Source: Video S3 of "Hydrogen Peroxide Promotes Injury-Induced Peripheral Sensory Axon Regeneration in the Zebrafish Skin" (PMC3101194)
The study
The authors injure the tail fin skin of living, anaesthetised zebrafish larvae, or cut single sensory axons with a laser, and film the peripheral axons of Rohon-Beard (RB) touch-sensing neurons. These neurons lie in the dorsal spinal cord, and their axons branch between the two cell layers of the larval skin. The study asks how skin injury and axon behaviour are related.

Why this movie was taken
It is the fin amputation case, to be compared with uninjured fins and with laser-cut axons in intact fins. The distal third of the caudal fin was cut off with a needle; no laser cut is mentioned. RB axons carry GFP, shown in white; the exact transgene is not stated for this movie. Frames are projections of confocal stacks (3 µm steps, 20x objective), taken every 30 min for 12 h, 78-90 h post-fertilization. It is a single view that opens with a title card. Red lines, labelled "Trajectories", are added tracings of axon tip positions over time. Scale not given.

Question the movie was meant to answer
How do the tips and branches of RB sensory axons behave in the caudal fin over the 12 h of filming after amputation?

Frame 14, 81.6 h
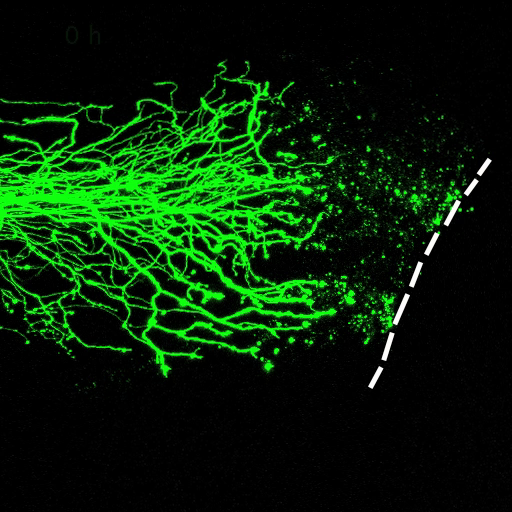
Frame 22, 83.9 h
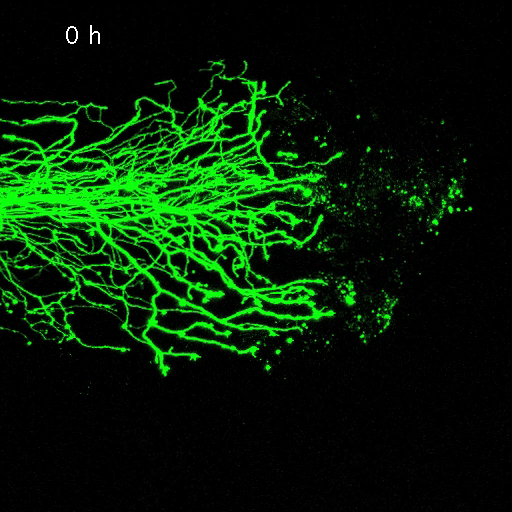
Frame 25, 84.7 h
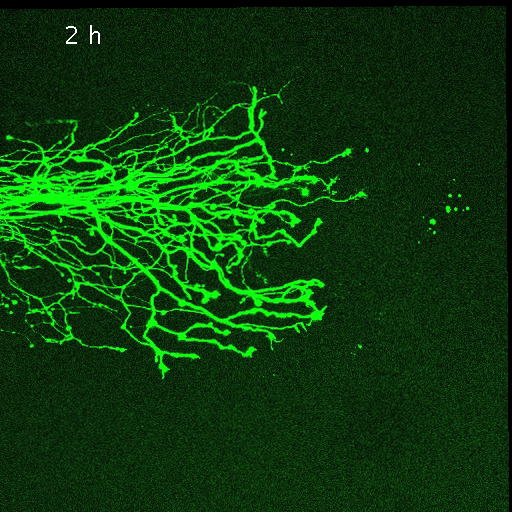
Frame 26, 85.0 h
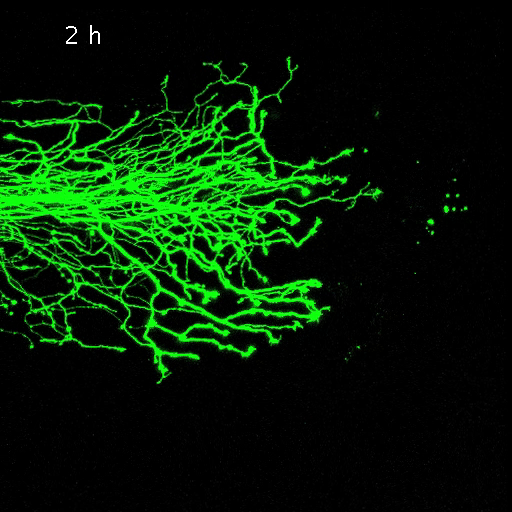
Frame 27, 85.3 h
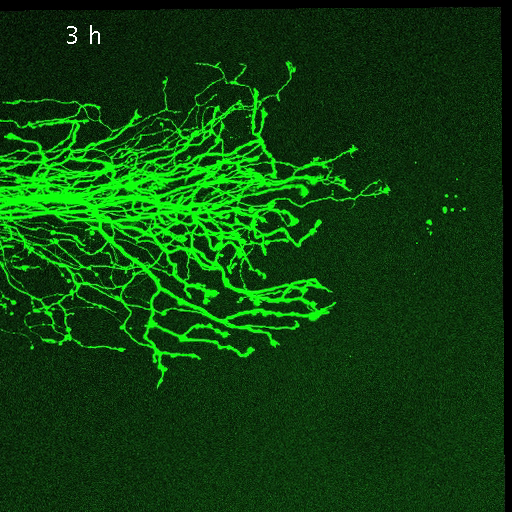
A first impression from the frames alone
The endings nearest the cut grow least, while more distant midline and dorsal endings grow most. The cut is oblique but the surviving axon front is not parallel to it, so the ventral endings start closer to the marked cut than the midline ones. The ventral endings mostly hold or send out short fine processes, while the midline axons cross most of their wider gap. Response therefore does not simply rise with closeness to the wound. Inference: a near-wound zone may be inhibitory, an intermediate signal level may be best, the amount of vacant skin may matter, or the ventral axons may be more damaged.

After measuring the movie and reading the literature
A few branches regrow; distance doesn't decide which
In one amputated larval fin, only 3 of 16 followed nerve endings grew long; none was among the endings nearest the cut, but 16 endings are too few to blame the wound, and one long branch later grew to within about 20-25 µm of it.

Reversed cuts, single-neuron labels and a wound-signal map, which the proposed mechanisms need, are absent from these movies; what follows is one fin.

The first reader saw that in a fin cut at a slant the sensory endings nearest the wound hardly grow while more distant ones fill the empty skin. The first half stands: five ventral tips moved 3-22 µm in about five hours, most of it no larger than the local drift of the tissue. The second half is too broad. Only 3 of 16 tips grew far: 67, 49 and 58 µm, from about 84, 97 and 167 µm away. Eight of 11 midline and dorsal tips did not. At matched distance (83-105 µm) two of nine tips grew over 40 µm and six moved 11 µm or less. Growth has no significant relation to distance (rho -0.22, p=0.41). With three leaders among 16 tips, the absence of any among five ventral tips has a 29% chance of arising at random, so even the ventral deficit is not established.

From about 4 h one process, traced to the midline stem, turns ventrally in front of the still ventral stumps and comes to some 20-25 µm from the original cut line. This one event shows that skin near the wound admits an axon by then, which speaks against lasting inhibition there; a brief early one remains possible. Lower-midline stumps facing wide empty skin also stay still, and Fig. S3B finds no effect of severed arbor size, which speaks against vacancy alone.

I tested whether thick, bulb-tipped ends are the static ones. Near the cut the trend holds in sign at every setting, but over all tips it is weak, and thick bulb-ended branches grow well in Videos S4 and S10. I therefore do not keep calibre as the cause. Branch-to-branch variation of unknown origin is the best description; a dorsal-ventral difference, damage and avoidance of former territory stay open.

No other amputated fin repeats the pattern clearly: S10 partly, S4 the reverse, S5 no test; the duox1 morphant grows little anywhere.

Fig. 1D plots this larva, and its red tracks already show the asymmetry. The text does not discuss it and uses distance only to separate near from far laser cuts. The finding is real as a description of this fin, visible in print, and its mechanism is not supported. Many fins with both slants and labelled single neurons would settle it.

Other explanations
1. Near-wound inhibition or optimum at intermediate signal (about 10%). For: nearest tips grow least (0 of 3 leaders within 70 µm). Against: one midline process later enters that zone; branches near the cut grow most in Video S4; the paper finds H2O2 promoting and needing no gradient. Early inhibition that lifts by 4 h is not excluded. No wound signal was imaged.
2. More vacant skin (about 10%). For: ventral gap is narrower. Against: lower-mid tips F and G face roughly 90-100 µm of empty skin and moved 1 and 6 µm; Fig. S3B, severed arbor length does not correlate with activity. Vacant area per tip was not measured.
3. Dorsal-ventral difference (about 15%). For: 0 of 5 ventral leaders. Against: 8 of 11 other tips are not leaders either; chance 0.29.
4. More damaged or thicker ventral branches (about 10%). For: the near-tip calibre trend. Against: weak over all tips; thick growing tips in S4 and S10. Damage itself not measured.
5. Avoidance of own former territory (about 5%). For: known in trigeminal axons at 78 hpf. Against: amputation relieves avoidance. Untestable without single-neuron labels.
6. Drift or display artefact: explains small moves, not the 49-67 µm leaders.

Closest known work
PMC3101194 (source, opened) is nearest: same larva plotted in Fig. 1D, short-range promotion by wound H2O2, no effect of severed arbor length. Left as new: only the tip-by-tip count (3 of 16 leaders, no distance relation) and one process filling the gap in front of static stumps, in one fin.
PMC2805760 (opened, passages): cut trigeminal axons at 78 hpf stall, skirt or turn from former territory. Same: stalled tips. Differs: head, laser, no wound.
PMC11361710 (opened, passages): transection damage is local and almost resolved by 1 h, density 89.5% of uninjured at 24 h; burns spread damage and impair regrowth. Differs: bulk density, no tip analysis.
PMC3780720 (opened, passages): new growth cones from the stump after debris clears; no distance rule found in passages.
PMC12606303 (opened, passages): redox control after fin amputation; no tip map found in passages.
PMC12114523 (abstract opening only): RB calibre varies locally.

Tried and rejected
Distance-growth relation: tested, not found. Calibre or bulb shape as the general cause: negative trend near the cut, weak overall, contradicted by growing thick bulb-ended tips in S4 and S10. Earlier claim of no drift: withdrawn, local drift found. Band fronts alone: lower-midline band advances only because midline branches enter it. Sector pixels at frame 22 are debris, not axons. Authors' tracks merge into one component in this movie and cannot be read per tip.

